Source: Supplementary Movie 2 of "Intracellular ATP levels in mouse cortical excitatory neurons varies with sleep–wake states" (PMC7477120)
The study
The authors use a genetically encoded fluorescent sensor to record ATP inside cortical excitatory neurons of living mice, with EEG and EMG to score wake, non-REM sleep and REM sleep.

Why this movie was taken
It is a representative wide-field recording of the cortical surface of a head-fixed Thy1-ATeam mouse, imaged through the skull. The FRET sensor AT1.03YEMK (ATeam) is expressed in pyramidal neurons under the Thy1 promoter; a higher yellow/cyan fluorescence ratio means more ATP. The supplement says the movie covers a transition from REM to non-REM sleep, but does not say at which frame it occurs. Single false-colour panel, with no printed clock, state label or colour key; warmer colours are presumably a higher ratio. Image orientation is not labelled. Images were acquired at 1 Hz; the movie has 240 frames, but the real time per movie frame is not stated. The scale bar is given as 1 cm, which does not fit the stated 12 × 9 mm imaged field, so it may be nearer 1 mm.

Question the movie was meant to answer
Does the ATP signal over the cortical surface change around a sleep-state transition, and if so, where, when and in which direction?

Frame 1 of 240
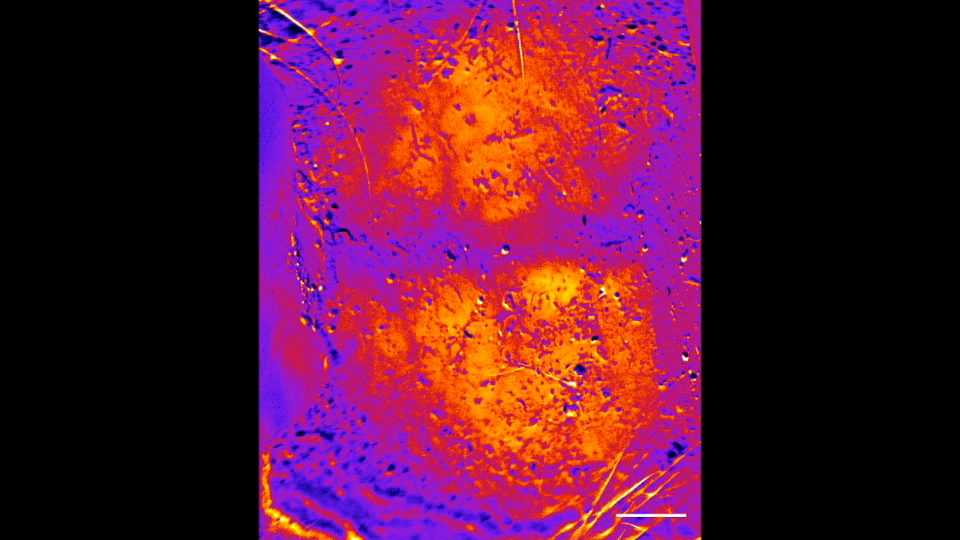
Pyramidal neurons in the two cortical hemispheres are reporting their cytosolic ATP through the skull. They occupy two broad high-ratio territories separated by a low-ratio band that is probably the midline, with its large venous sinus. Both territories narrow toward one end, which is probably frontal, although the orientation is not labelled. ATeam, an ATP-binding subunit linking two fluorescent proteins, folds when it binds ATP and raises the yellow/cyan ratio, so each patch averages many neurons, weighted toward superficial cortex and its dendrites.

These neurons spend ATP mainly on pumping back the ions that move during synaptic and spiking activity, and restore it by mitochondrial respiration and glycolysis, fed by blood flow and probably astrocytic lactate. The level is therefore a balance: it falls if demand outruns synthesis and rises if supply exceeds demand. REM and non-REM sleep differ in firing, neuromodulators and blood flow, so a transition tests that balance.

At the start, the ratio is elevated in both hemispheres but patchy, highest in one patch beside the midline. This unevenness need not mean uneven ATP, because sensor expression, bone and haemoglobin absorption also shape it; the low-ratio surround with hairs is not informative cortex. One frame cannot show the sleep state, so it serves only as the baseline for later change.

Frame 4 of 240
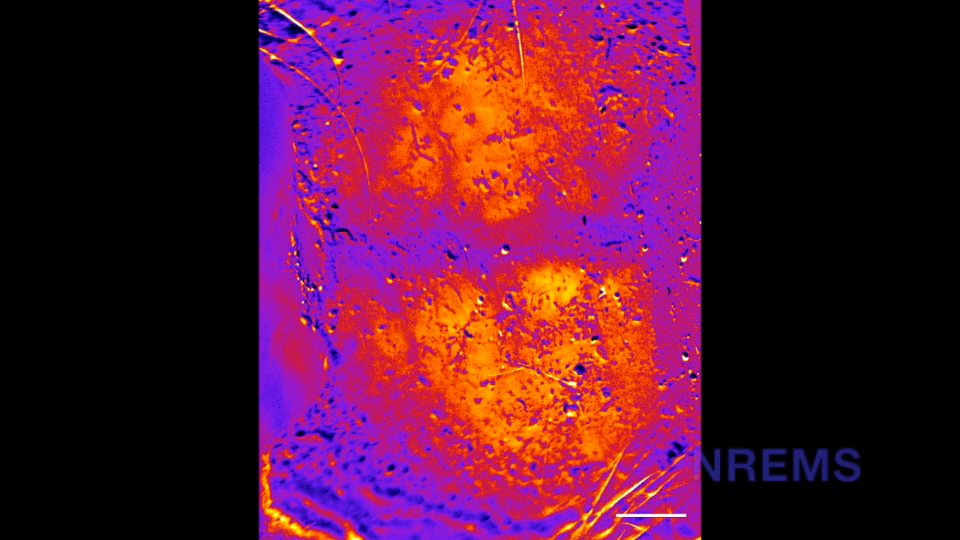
The animal is in non-REM sleep as the movie opens: an on-screen NREMS label fades in over these frames, so the first frames are a non-REM baseline. A REM episode, if the movie shows one, must come later.

The pyramidal neurons hold their ATP steady over this short interval. Both hemispheres keep the same high-ratio patches, including the one beside the midline, with no shift larger than frame-to-frame flicker. Synthesis therefore roughly matches use at this scale. In non-REM sleep generally, cortical neurons alternate between firing and silent phases, often about once a second. A signal pooled over many cells and sampled at 1 Hz would probably not resolve any ATP swings within those cycles. The label marks the scored state, not a change in metabolism at this moment.

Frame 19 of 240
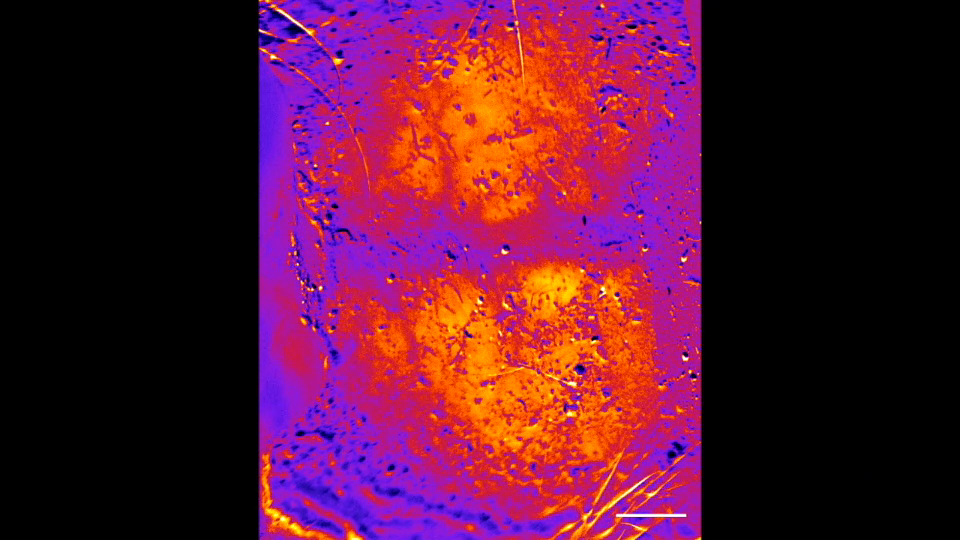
The pyramidal neurons still hold their ATP near the opening non-REM level. Both hemispheres keep the same ratio pattern, including the high patch beside the midline, and I see no sustained rise, fall or spreading front beyond frame-to-frame variation. ATP use and resynthesis therefore remain close to balanced at this resolution. This does not mean the neurons are metabolically quiet: turnover can be fast while the pool stays level, because respiration, glycolysis and the phosphocreatine buffer replace ATP as ion pumps consume it. Opposing changes in different cells or layers could also cancel within each patch.

The NREMS label brightens and then fades away, with no new state named and no accompanying change in the neurons' signal. Its fading could be a brief caption ending rather than the animal leaving non-REM sleep, so I would not place a transition here. The interval extends the non-REM baseline, at least while the label is visible.

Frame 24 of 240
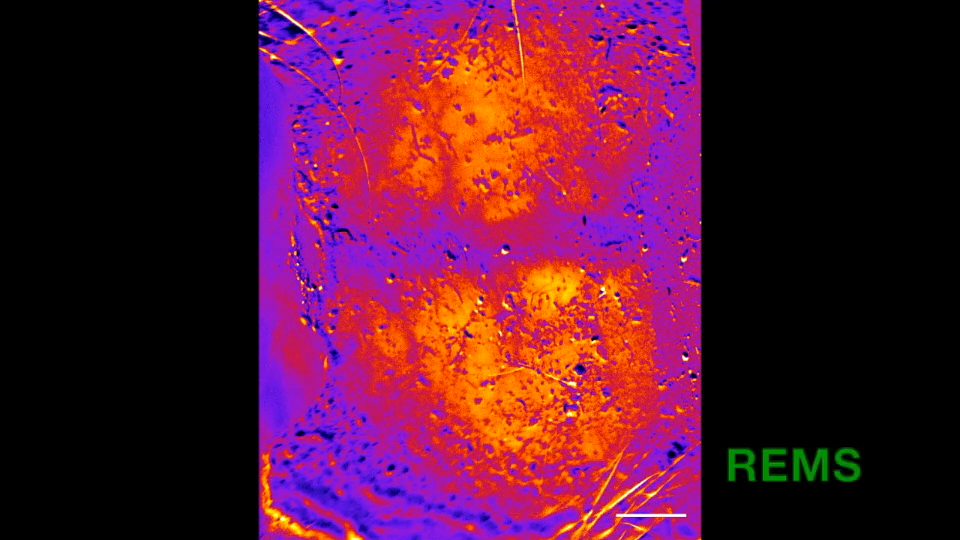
The mouse is now scored as entering REM sleep, and pyramidal neurons at one end of the cortex begin to lose ATP signal almost at once. As a REMS label fades in, the ratio slips in the bright patch beside the midline and across the broad, probably rear, end of its hemisphere, by about three times the earlier non-REM scatter. The matching end of the other hemisphere slips a little less, while the opposite, probably frontal, ends have not fallen. The fading NREMS caption therefore did precede a state change, from non-REM to REM.

In REM sleep generally, cholinergic drive helps replace slow oscillations with an activated cortical EEG, and in mice cortical blood volume rises, starting at the back of the cortex (PMC13408869). Demand and supply can thus both increase. A fall in ATP would mean that use outruns synthesis in the neurons that are affected first.

The early, local start would fit rear cortex, perhaps retrosplenial and visual areas, engaging first. A rise in blood volume could also lower the ratio optically, and the caption fade blurs the exact onset, so a lag cannot be measured precisely.

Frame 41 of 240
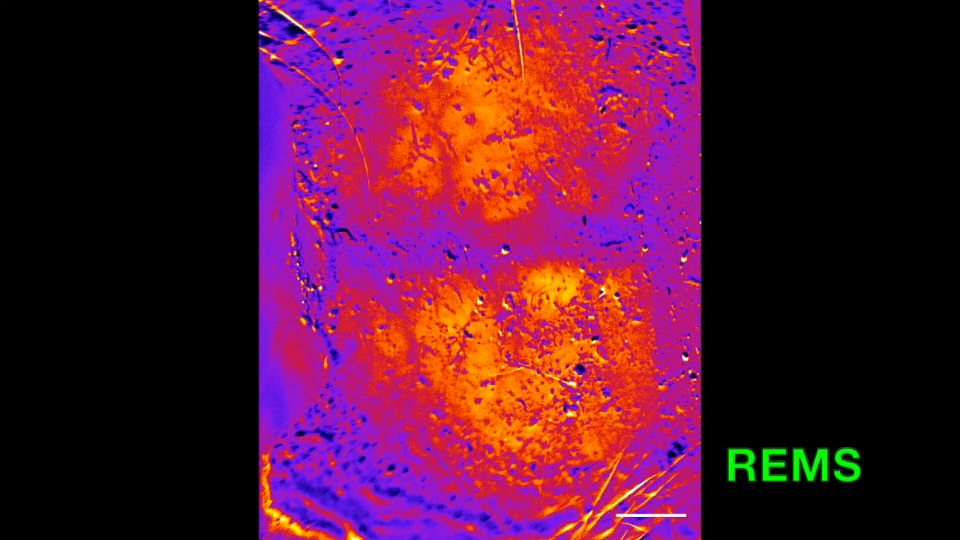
The pyramidal neurons are running an ATP deficit that deepens and spreads as REM sleep continues. The bright patch beside the midline loses the most, about seven times its earlier non-REM scatter, and the broad end of both hemispheres falls with it. The middle of each territory follows from about frame 32, and the narrow, probably frontal, ends only begin to fall as the interval closes. The decline is gradual, but it has a clear order along the cortex.

If it is ATP, use is outpacing synthesis first in cortex that is probably posterior, then farther forward, even though blood flow generally rises in REM. The same order on both sides fits a state change recruiting cortical areas in sequence better than one local active spot. In other mice, blood volume at REM onset also rises at the back about 15 s before the front (PMC13408869). Haemoglobin absorbs the sensor's two emissions unequally, so some of this front may be vascular, and acidification can dim the yellow protein. A reversal after REM would strengthen the link to sleep state, but would not by itself exclude these effects.

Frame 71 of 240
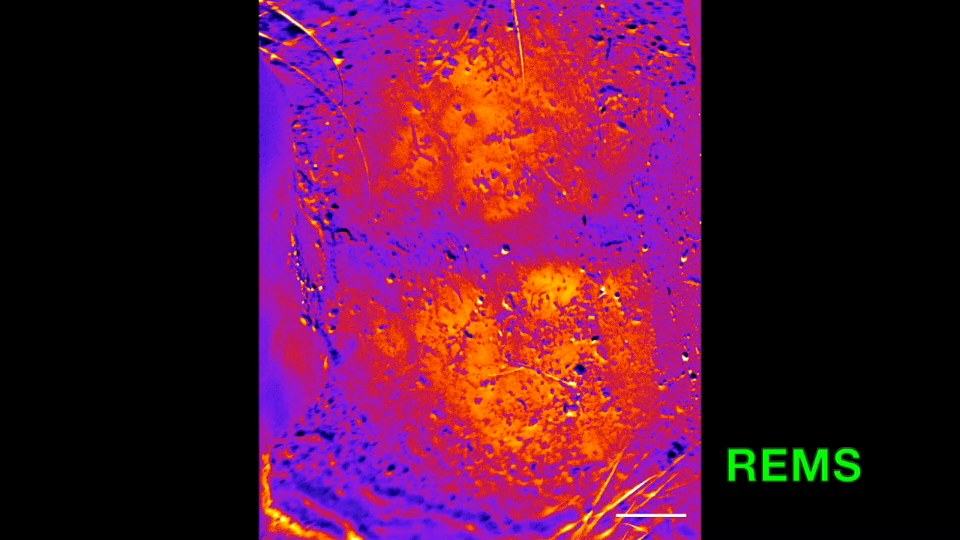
The pyramidal neurons slide into a clear ATP deficit throughout both hemispheres, and the loss then slows toward a plateau. The ratio falls most steeply until about frame 60 and drifts only slightly afterwards. Frontal-side cortex now joins fully: the broad, probably rear, end reaches half of its fall near frame 40, and the opposite end about ten frames later. The bright patch beside the midline loses the most in absolute terms, although it also carries the strongest sensor signal, so this need not mean the largest proportional loss of ATP.

A slow decline that flattens is what a balance reaching a new, lower setting would produce, with synthesis again matching use. Its smooth, shallow course does not resemble the abrupt collapse expected of ischaemia or spreading depolarisation.

The midline band dims too, while the surround beside the cortex hardly changes. Scattered light from neighbouring cortex could explain the band, but so could rising blood volume, so part of the decline may be haemodynamic rather than neuronal.

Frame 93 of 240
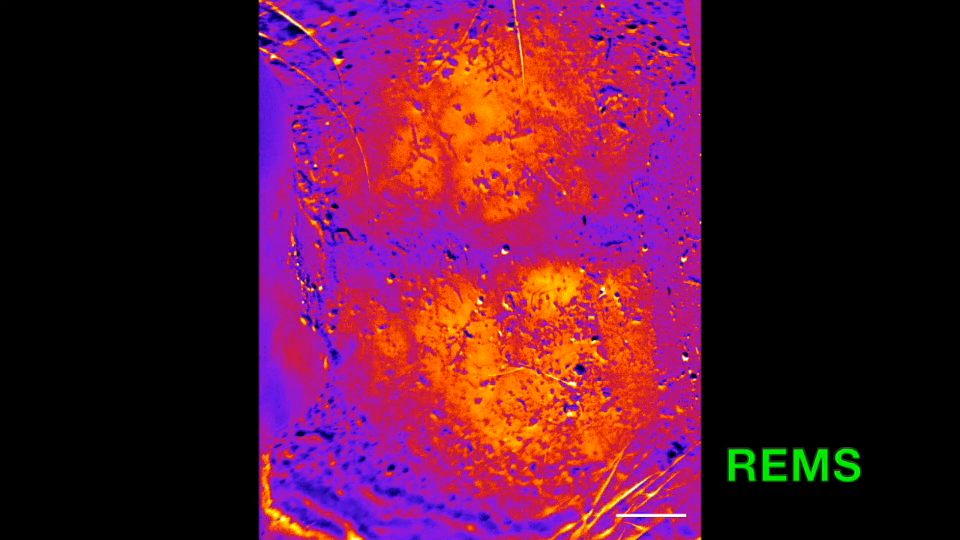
The pyramidal neurons reach their lowest ATP signal of the REM episode and then abruptly begin to regain it. The ratio drifts to a minimum near frame 85, about ten times the earlier non-REM scatter below its opening level. From frame 87 it climbs steeply in both hemispheres. By frame 93 the hemispheres have recovered most of a loss that took some sixty frames to build. The narrow, probably frontal, ends and the outer territories lead by two or three frames; the bright patch beside the midline, which had lost most, is only about half restored.

If it reflects ATP, synthesis now clearly exceeds use, probably because some REM-related demand switches off rather than fades while oxidative supply is still high. Rapid constriction of vessels dilated in REM could produce the same rise optically, and the midline band lifting too keeps that open.

The REMS label is still at full strength when the rise starts and only begins to dim near the end. The recovery therefore precedes the labelled end of REM. A brief arousal, or scoring in coarse epochs, could account for that lead; no new state is named.

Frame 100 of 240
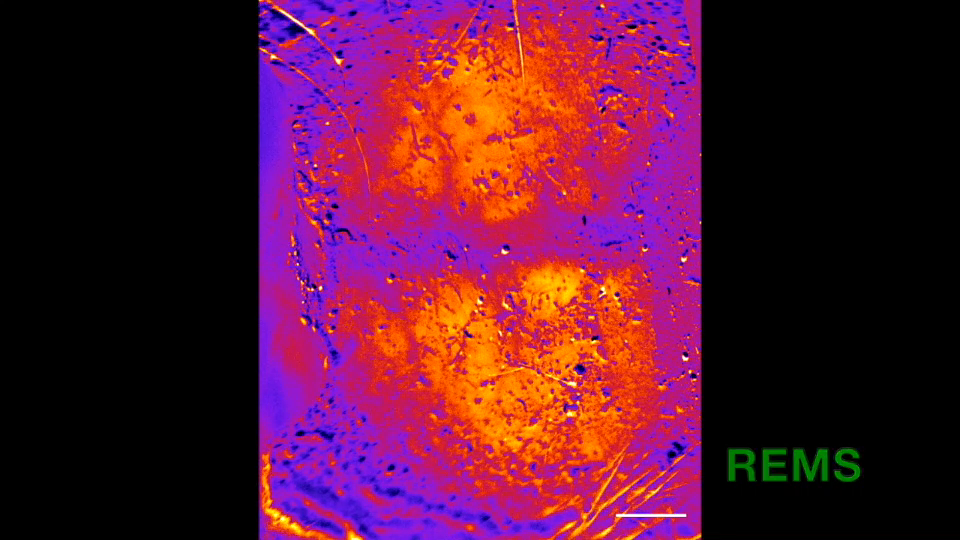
The pyramidal neurons go on regaining ATP and come back to about their opening non-REM level. The ratio keeps rising in both hemispheres, more slowly than in the preceding steep climb. The bright patch beside the midline, which lagged, now makes up most of its remaining loss, and the midline band recovers with its neighbours. Recovery is thus shared and almost complete by the end of these frames.

A fast rise followed by a slower approach would fit a pool in which demand drops sharply and a lingering surplus refills ATP and probably phosphocreatine. Cortex that fell first and farthest is completing its recovery last, so the areas engaged most in REM may be the slowest to disengage. Falling blood volume could follow the same course.

The REMS caption steadily fades without a successor. The NREMS caption faded the same way before REMS appeared, so the mouse is probably approaching the scored end of REM, but the fade itself is annotation, not physiology. The signal has nevertheless largely recovered while REM is still the last state named.

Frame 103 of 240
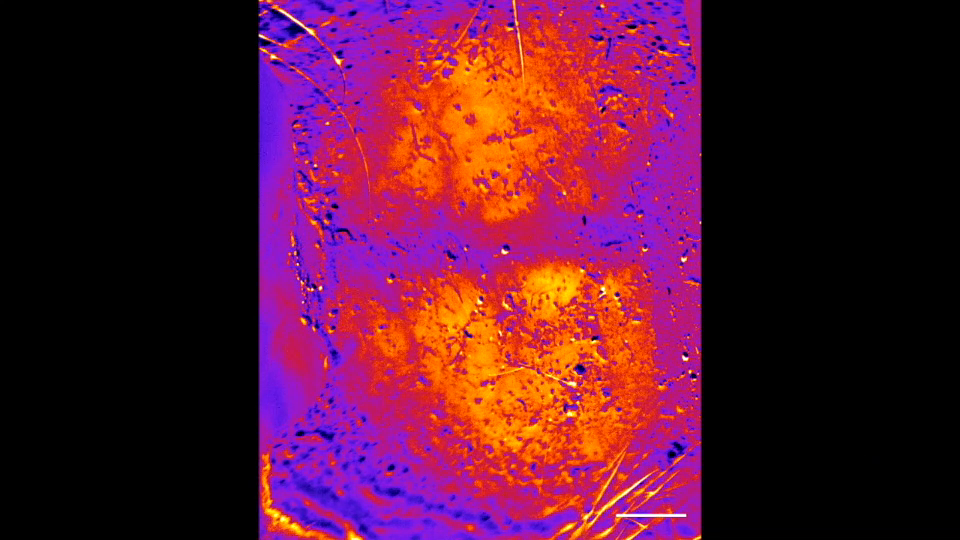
The pyramidal neurons push their ATP signal above its opening non-REM level as the REMS label disappears. The ratio rises further within these few frames in both hemispheres, ending roughly four times the earlier non-REM scatter above the starting level; the bright patch beside the midline is now above it as well. The recovery has become an overshoot.

If this is ATP, supply has for the moment run ahead of demand, as expected when firing and pumping drop faster than respiration and substrate delivery. Vessels narrowing below their earlier non-REM width could do the same optically. In naturally sleeping mice, arteries do constrict during the brief awakening that often ends a REM episode (PMC9941497), so a short arousal is a plausible common cause here, though nothing in the movie reports one.

The REMS caption is gone and no other state is named. The mouse is probably at the end of REM, but whether it is entering non-REM sleep or waking is still open.

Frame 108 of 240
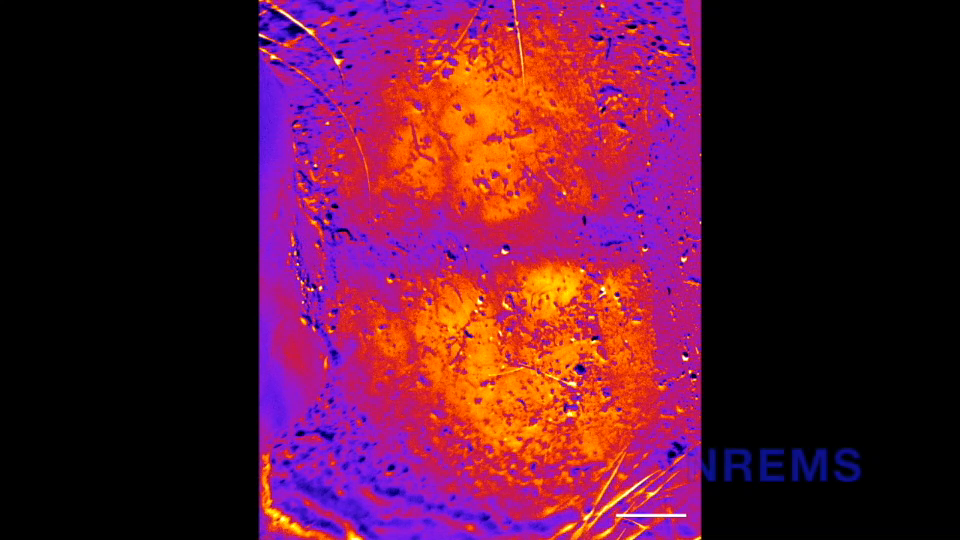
The mouse is now scored as returning to non-REM sleep, and its pyramidal neurons hold the raised ATP signal reached just before. An NREMS label fades in, which settles the question between waking and non-REM sleep and supplies the stated REM to non-REM transition. Both hemispheres stay some four times the earlier scatter above their opening level. The excess is largest in the middle and outer parts of both territories and small at the broad, probably rear, end.

The labelled switch itself therefore brings no new step: the large change, from deficit to slight surplus, has already happened. At REM exit generally, cholinergic drive falls, slow oscillations with silent phases return, and the high blood flow of REM subsides. If demand drops before supply, a temporary surplus like this would follow, and it should decay as supply winds down. Reduced blood volume could also hold the ratio up, so the overshoot is not proof of extra ATP.

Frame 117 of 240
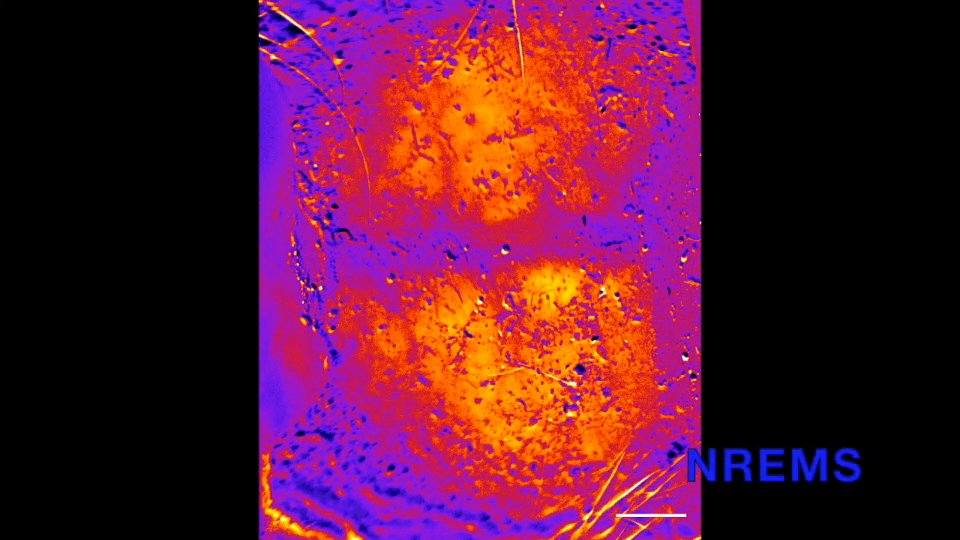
The pyramidal neurons lose their raised ATP signal and then regain it within the opening frames of scored non-REM sleep. The ratio drops to about its opening level near frame 111 and climbs again to frame 117, ending roughly six times the earlier scatter above that level. Both hemispheres, and more weakly the midline band, move together. The NREMS label only reaches full strength here, which confirms the state but adds no physiology.

The cortex has thus left the deficit of REM, but it does not settle at once. A swing shared by both sides points to a brain-wide influence, such as arousal-related neuromodulators, rather than local activity. If it is ATP, synthesis and use are briefly out of step in alternating directions. In non-REM sleep generally, mouse cortical blood volume also oscillates slowly, and strongly, in both hemispheres (PMC7758068), so a vascular contribution to the ratio is equally plausible.

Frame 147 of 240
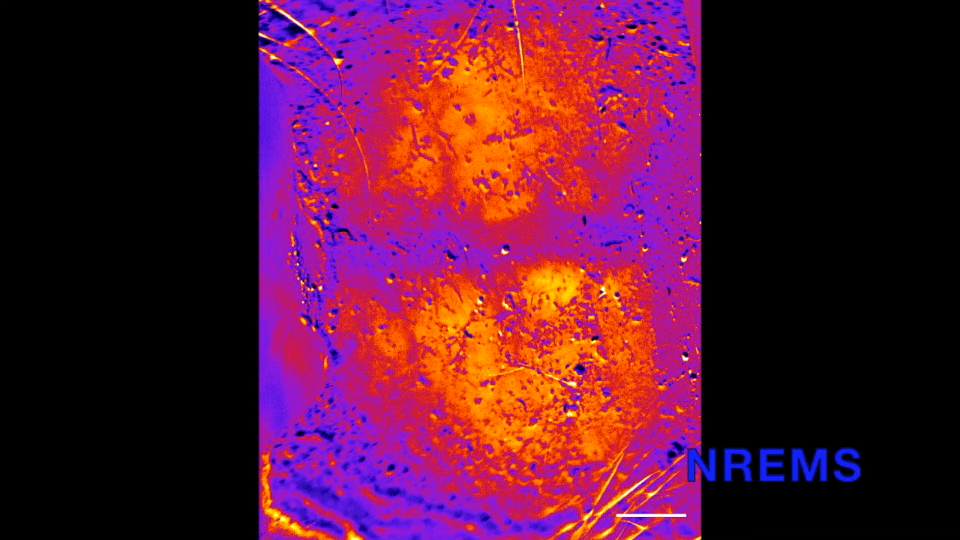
The pyramidal neurons show further brief ATP-signal surges in scored non-REM sleep, then settle. The raised ratio falls back to its opening level by about frame 121, rises again in two short peaks near frames 128 and 132, each about five times the earlier scatter, and from about frame 135 stays nearly level, slightly above where the movie began. Both hemispheres, including the bright patch beside the midline, follow the same course.

No renewed deficit appears, so the loss seen in REM has been fully made good. The brief peaks do not look like a slow refilling of the pool, which should build and fade smoothly. They may reflect short rises in arousal tone, which would change neuronal demand, astrocytic supply and vessel diameter together. The quieter end of the interval suggests that use and synthesis can match closely in non-REM sleep when such disturbances are absent.

Because the peaks rise and fall together on both sides, a large local disturbance is unlikely.

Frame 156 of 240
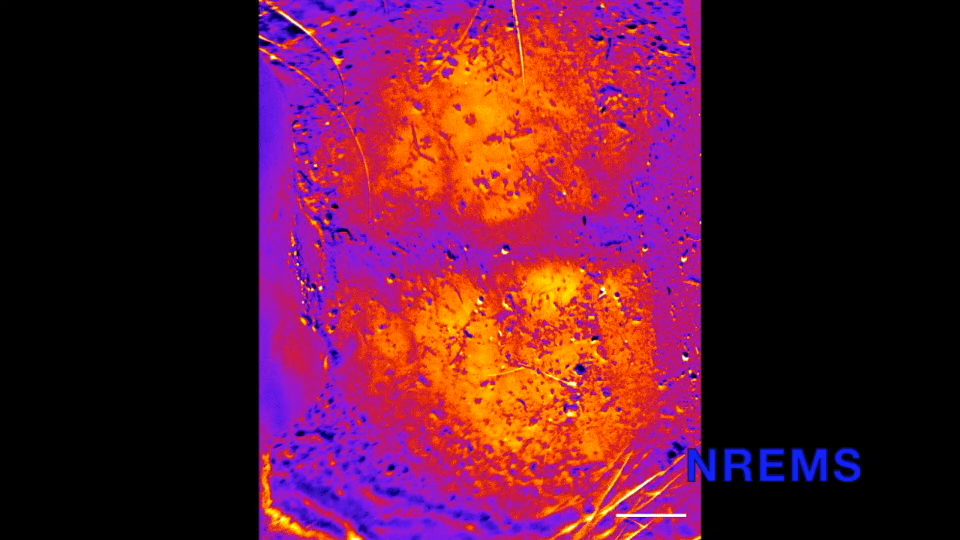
The pyramidal neurons in both hemispheres give a sharp surge of ATP signal in scored non-REM sleep. The ratio steps up near frame 151, holds, then climbs steeply over the last two frames to about ten times the earlier non-REM scatter above its opening level. The bright patch beside the midline and the narrow ends of the territories all take part, and the two hemispheres rise almost equally. The excursion is nearly as large as the REM deficit, but upward.

If it is ATP, supply has abruptly outstripped use across the cortex. A brief arousal within non-REM sleep is a plausible trigger: activating raphe serotonergic neurons raises ATP in these same neurons through lactate from astrocytes (PMC9881222). But arterioles also constrict during such micro-arousals (PMC9941497), and less blood could raise the ratio optically. The weaker rise of the midline band fits either. No label marks an arousal, and the cortex shows no visible movement, so the cause remains a guess.

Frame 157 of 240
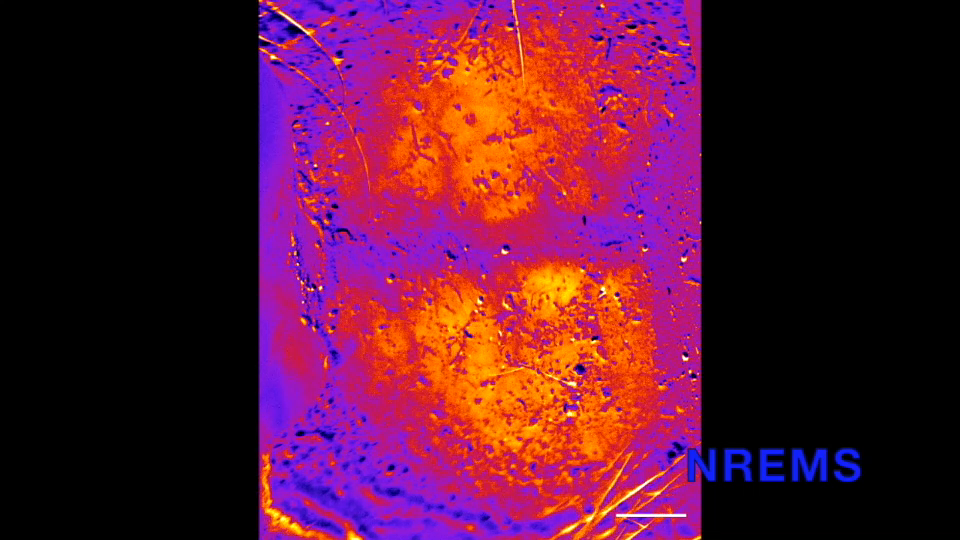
The pyramidal neurons lose most of the surge in a single frame. Both hemispheres drop together by more than half of the excess they had gained, and the bright patch beside the midline falls with them.

This step is several times larger than the usual frame-to-frame variation, so the surge and its loss are real changes in the signal rather than flicker. Their speed makes a pure ATP explanation less comfortable. A pool buffered by phosphocreatine should empty more gradually unless demand rose very steeply, although the real time between movie frames is not known. A quick return of vessel diameter, as after a brief arousal, could reverse the optical signal at least as fast.

The surge therefore does not represent a lasting gain after REM. It is better read as a short, brain-wide event within scored non-REM sleep, in which neuronal energy and blood supply may both have shifted.

